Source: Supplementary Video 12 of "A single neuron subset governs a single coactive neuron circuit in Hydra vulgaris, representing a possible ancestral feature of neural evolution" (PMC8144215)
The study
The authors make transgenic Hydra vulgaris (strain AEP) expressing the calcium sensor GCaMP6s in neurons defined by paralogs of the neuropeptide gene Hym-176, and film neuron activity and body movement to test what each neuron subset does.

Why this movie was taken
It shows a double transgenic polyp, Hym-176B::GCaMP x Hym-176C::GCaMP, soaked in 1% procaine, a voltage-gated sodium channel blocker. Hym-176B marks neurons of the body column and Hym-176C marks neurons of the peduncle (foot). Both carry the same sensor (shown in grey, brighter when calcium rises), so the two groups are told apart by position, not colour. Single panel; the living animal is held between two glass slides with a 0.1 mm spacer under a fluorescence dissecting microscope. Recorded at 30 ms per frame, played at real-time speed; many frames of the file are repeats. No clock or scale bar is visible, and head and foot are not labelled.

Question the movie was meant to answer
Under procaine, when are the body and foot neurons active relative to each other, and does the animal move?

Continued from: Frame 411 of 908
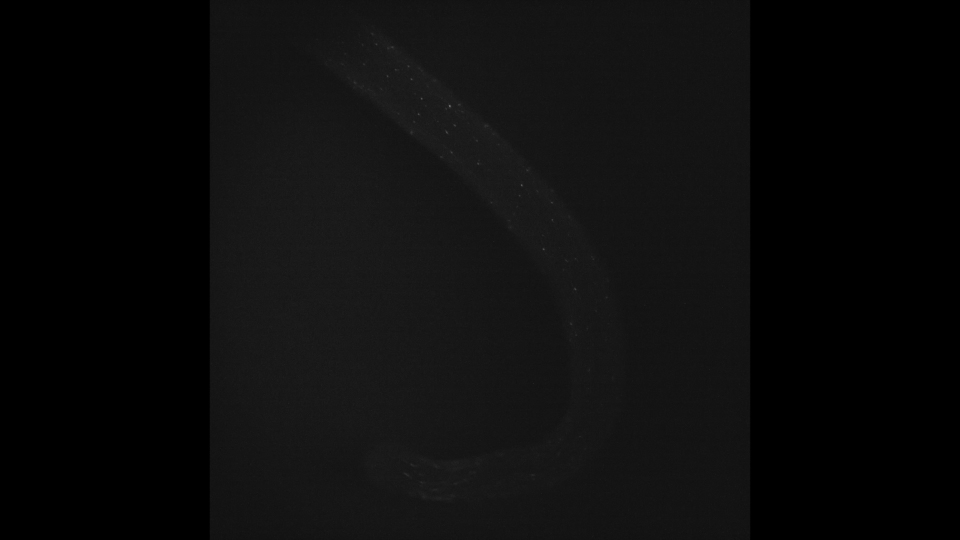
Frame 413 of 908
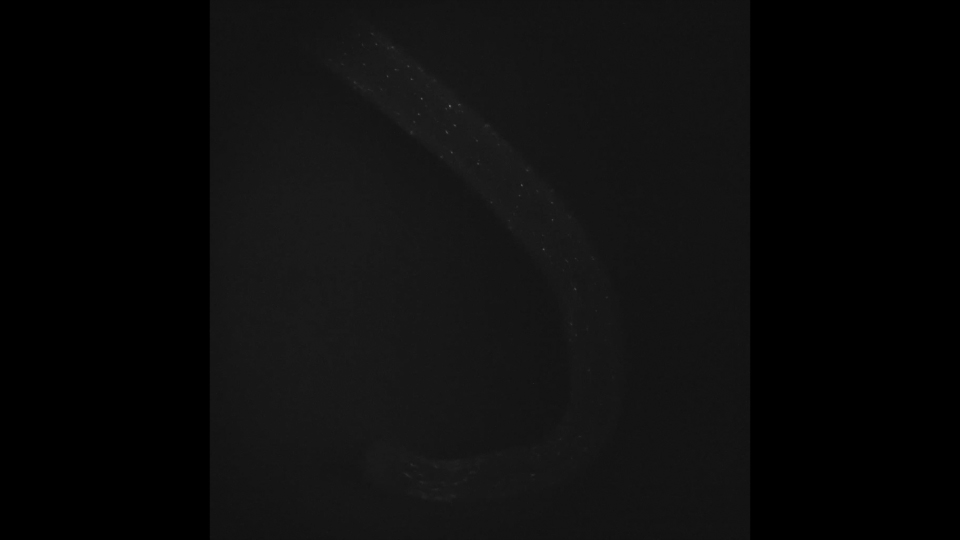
The fifth body volley is under way. In these roughly 60 ms, Hym-176B cell bodies along the arm and at its margins gain slightly, and a few faint ones separate from the background. So short an interval could show only part of a GCaMP6s rise, but it continues the climb of the last tenth of a second without a break.

The Hym-176C neurons show no matching rise, as expected if the peduncle follows the body arm by about 0.4 s. The column keeps its length and bend; 60 ms is too short to test for a contraction, so this interval adds nothing to the case for uncoupling.

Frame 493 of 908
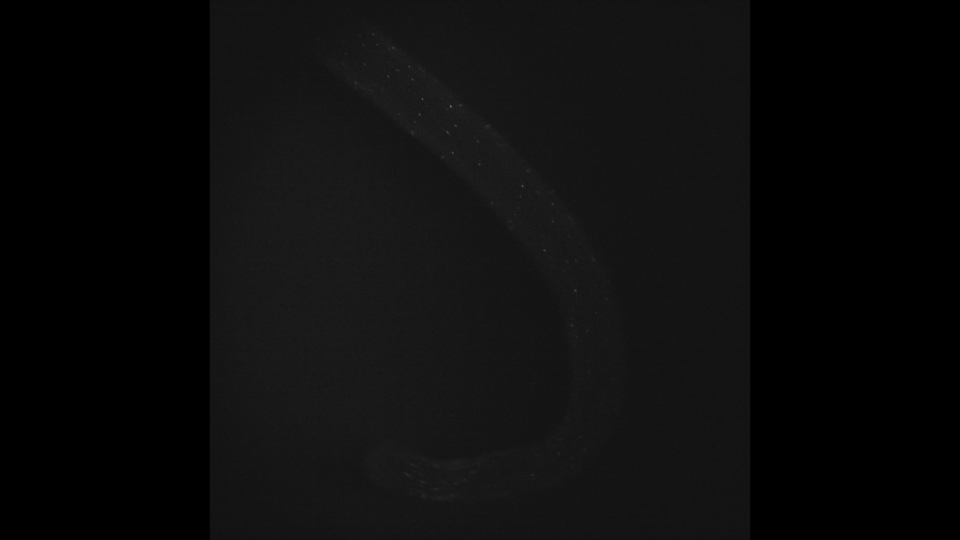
The fifth volley completes in both neuron groups and then runs down. Hym-176B cells finish their rise within the first few tenths of a second. The Hym-176C group starts to brighten about 0.3 s into the interval, which is about 0.4 s after the body arm, and reaches its usual peak roughly 0.3 s later, with processes distinct on the column side. Both groups then fade together for the rest of these 2.4 s, and faint cells at the column's margins sink lowest by the end, when the next volley would be due.

The rhythm, order and lag are therefore unchanged for a fifth time. The body cells' step is smaller than in the first volleys, but it starts from a higher level, so I read it as summed calcium in these neurons more than as fewer cells firing. The peduncle again stops at the same ceiling.

The column drifts slightly but does not shorten, so the muscle remains inactive.

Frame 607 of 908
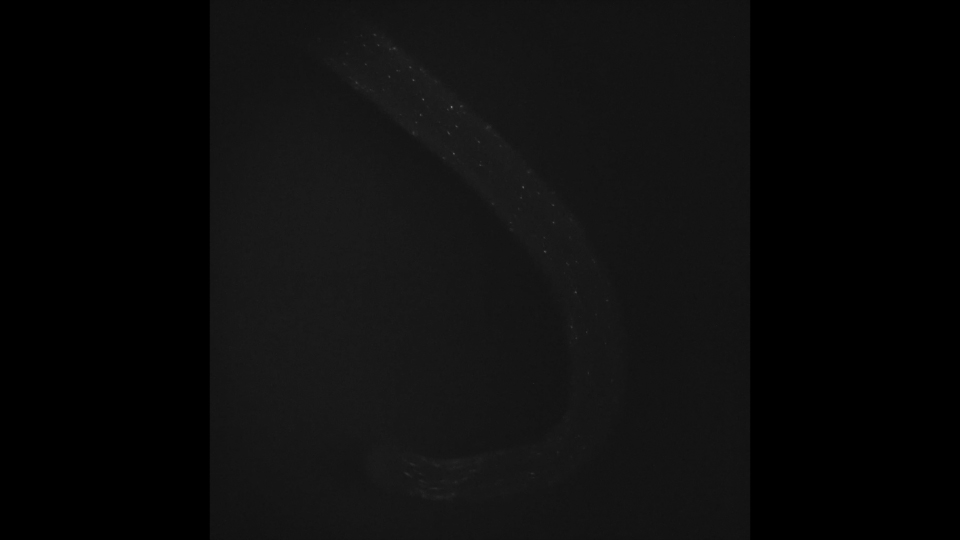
Both neuron groups fire twice more in these 3.4 s, so the rhythm continues. Hym-176B cells brighten along the arm about 0.3 s in, and the Hym-176C group follows about 0.4 s later and reaches its usual peak. Both then fade together. About 2.7 s after the sixth onset the arm brightens again in a seventh volley. At the end of the interval the peduncle neurons have just begun to rise, again about 0.4 s behind.

The spacing of 2.4 to 3 s and the body-to-foot order have held for seven volleys, which argues against a steadily deepening block of the neurons by procaine over this period. The body cells' steps have become small, and those round the bend are hard to tell from noise, because the cells start each volley with calcium still raised from the last.

The column keeps its length and bend through both volleys, which adds to the evidence that this firing is uncoupled from muscle shortening.

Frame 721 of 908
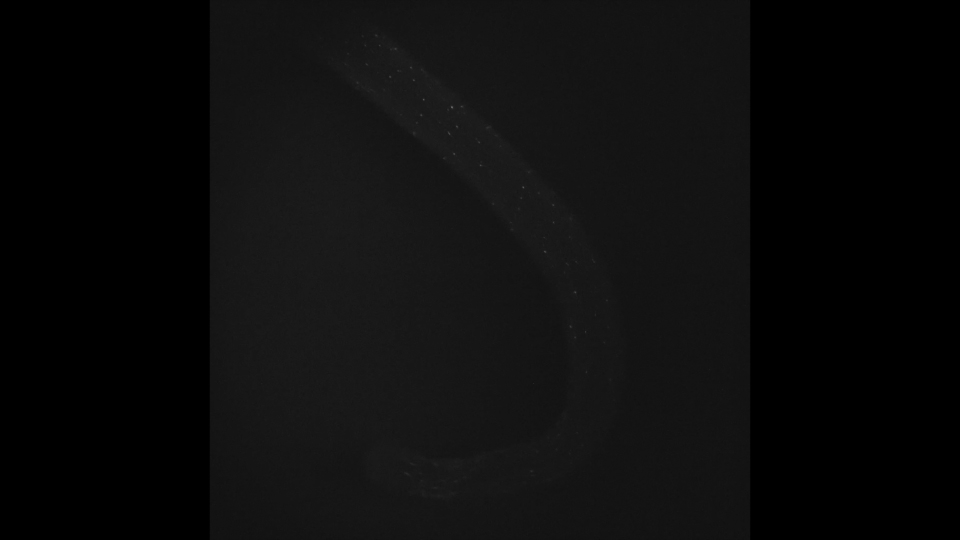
The peduncle completes its answer to the seventh body volley, and then both neuron groups decline without firing again. The Hym-176C neurons rise to their usual peak within the first 0.3 s, while the Hym-176B cells hold their highest level yet. From there the peduncle group fades steadily, until about half of its rise is gone and only some cell bodies and processes stand out. The body cells dim more slowly. Bleaching should dim both groups, so the peduncle's larger loss fits faster calcium clearance there.

An eighth volley was due about 2.6 s into the interval and does not come. The pacemaker may have reached the end of a bout, as Hydra's contraction circuit does in other work, or procaine may by now be suppressing it.

The column keeps its length and bend, so no delayed contraction follows the seventh volley.

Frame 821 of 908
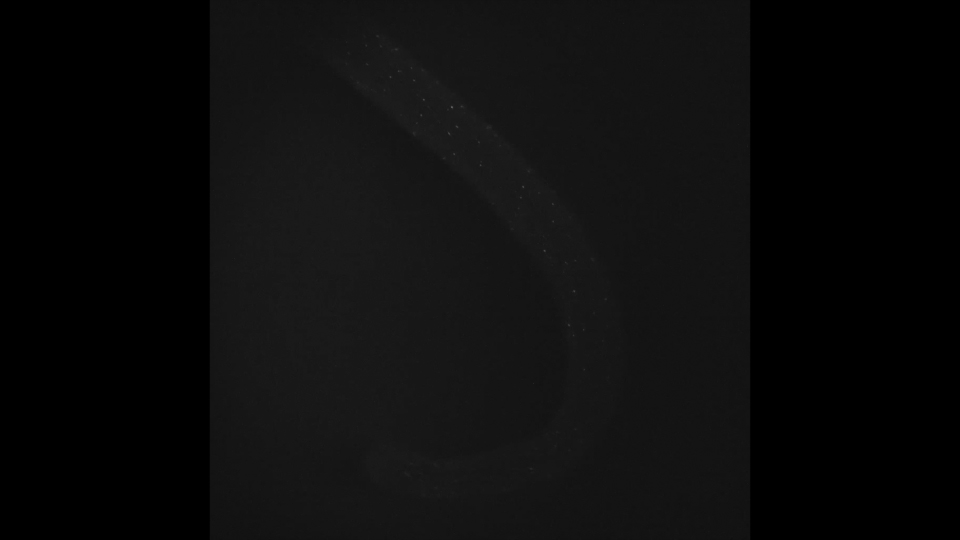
Both neuron groups drift down over these 3 s, and neither fires a new volley. The Hym-176C processes above the foot fade steadily without rebounding, until only about a quarter of the volley-driven rise remains. This long, smooth tail shows why the group never returned to baseline between volleys 2.4 to 3 s apart: each new volley arrived before the calcium of the last had been cleared.

The Hym-176B neurons dim more slowly, and the brightest cell bodies along with those round the bend keep most of their glow. Slower clearance, a higher resting signal or continued low-level firing in the body cells could explain the difference. The rhythm has now missed more than one beat, which fits either a pause between bouts or procaine block.

The bend shifts slightly, but the column does not shorten, so the muscle stays slack.

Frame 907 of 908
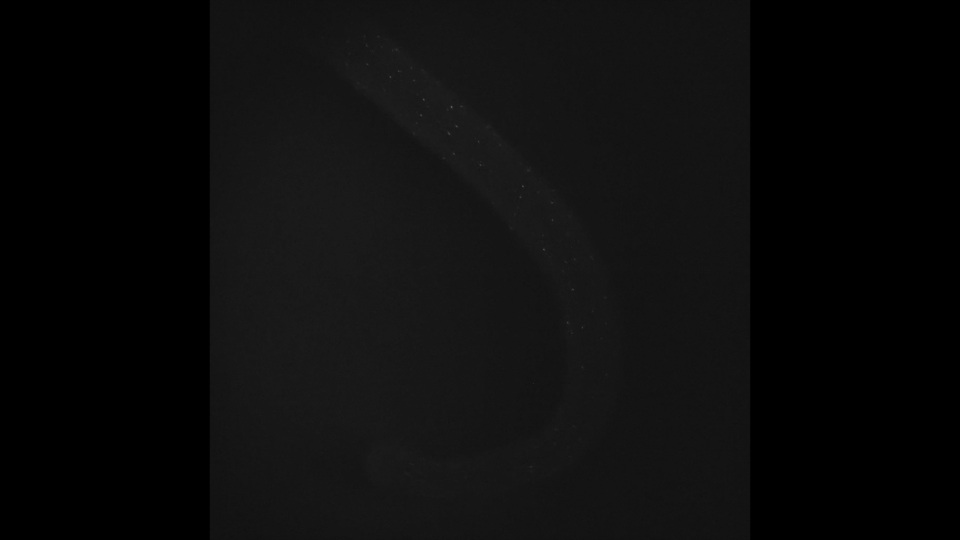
Both neuron groups are silent at the end, though only the peduncle is close to its starting state. For these last 2.6 s no cells brighten together. The Hym-176C neurons above the foot lose their last distinct processes, and about a tenth of their rise remains. The Hym-176B neurons also dim, yet more of them stay visible than at the start, with somewhat under half of their summed rise left in the arm. Their calcium, or the sensor bound to it, is cleared more slowly. The net has now gone about 9 s without a volley, against its earlier 2.4 to 3 s interval, which fits a pause between bouts or block by procaine.

Over the whole movie, synchronous firing persists in procaine as seven volleys. Each began in the body neurons and reached the peduncle about 0.4 s later, with a peduncle peak of nearly constant size, so the coupling is one-to-one. The column drifts slightly sideways yet never shortens, so procaine probably acts between firing and muscle shortening, at transmission or in the muscle itself. This movie alone, without an untreated animal, does not exclude some other reason for the stillness.

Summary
Hydra's epithelial cells are its muscle, and a diffuse nerve net drives them. Here GCaMP6s reports calcium in Hym-176B body neurons and Hym-176C peduncle neurons during sodium-channel block by procaine. Both groups are quiet for nearly 2 s. They then fire seven volleys. The body arm begins each one, at about 1.8, 4.4, 7.4, 9.9, 12.3, 15.1 and 17.8 s. The rise passes round the bend, and the peduncle neurons follow about 0.4 s later. The peduncle reaches nearly the same peak every time and loses about a quarter to a third of its rise before the next volley. The body neurons lose less between volleys and climb stepwise. After the seventh volley no further one comes for about 9 s. The peduncle falls almost to its starting level, but many body neurons remain brighter than at the start. The column drifts slightly sideways and never shortens. Times count 30 ms per frame and could be about a tenth longer.

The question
The movie answers both parts for this animal and period. Timing: body and peduncle neurons are active together, one-to-one over seven volleys, with the body leading by 0.4 to 0.5 s (for example frames 61 and 75, 148 and 165, 330 and 343, 593 and 607). The orderly spread along the column fits conduction from body to foot, though a shared drive with a fixed delay is not excluded.

Movement: the animal does not contract. The foot tip stays in place and the spacing between neurons stays within about 2% while both groups fire seven times. In the untreated animal of the same double line (Supplementary Video 10), the column shortens with successive volleys to well under half its length. That animal is mounted differently, but it shows that such firing normally comes with contraction. So procaine probably uncouples neuronal firing from shortening, by blocking transmission to the muscle or the muscle's own excitation; the movie does not show which.

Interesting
1. Body calcium signals add up from volley to volley and fade slowly, while the peduncle returns to one ceiling and decays faster: about 13% of its rise is left at the end, against about 45% in the body arm. Calcium clearance may differ between the two neuron types, or body cells may keep firing at a low level; the peduncle's fixed peak may be sensor saturation. Confidence in the difference is high, in its cause low. A calcium-insensitive reference fluorophore and a lower-affinity sensor would help.

2. Seven volleys came 2.4 to 3 s apart and then stopped. Regular volleys also run through a procaine-treated Hym-176B animal (Supplementary Video 14), so this rhythm may depend little on procaine-sensitive channels, perhaps using calcium current. The stop may be the normal end of a bout or late block. Dose series, washout, calcium-channel blockers and electrical recording would separate these.

3. The body leads the foot in every volley. Earlier work placed a contraction pacemaker in gap-junction-coupled peduncle neurons (PMC3882753), while cutting experiments gave the head network the larger role in spontaneous contractions (PMC8324302). The order here fits a start nearer the head, with the peduncle driven by it, at least in procaine. Filming the same line after removing the head or the foot would test this.

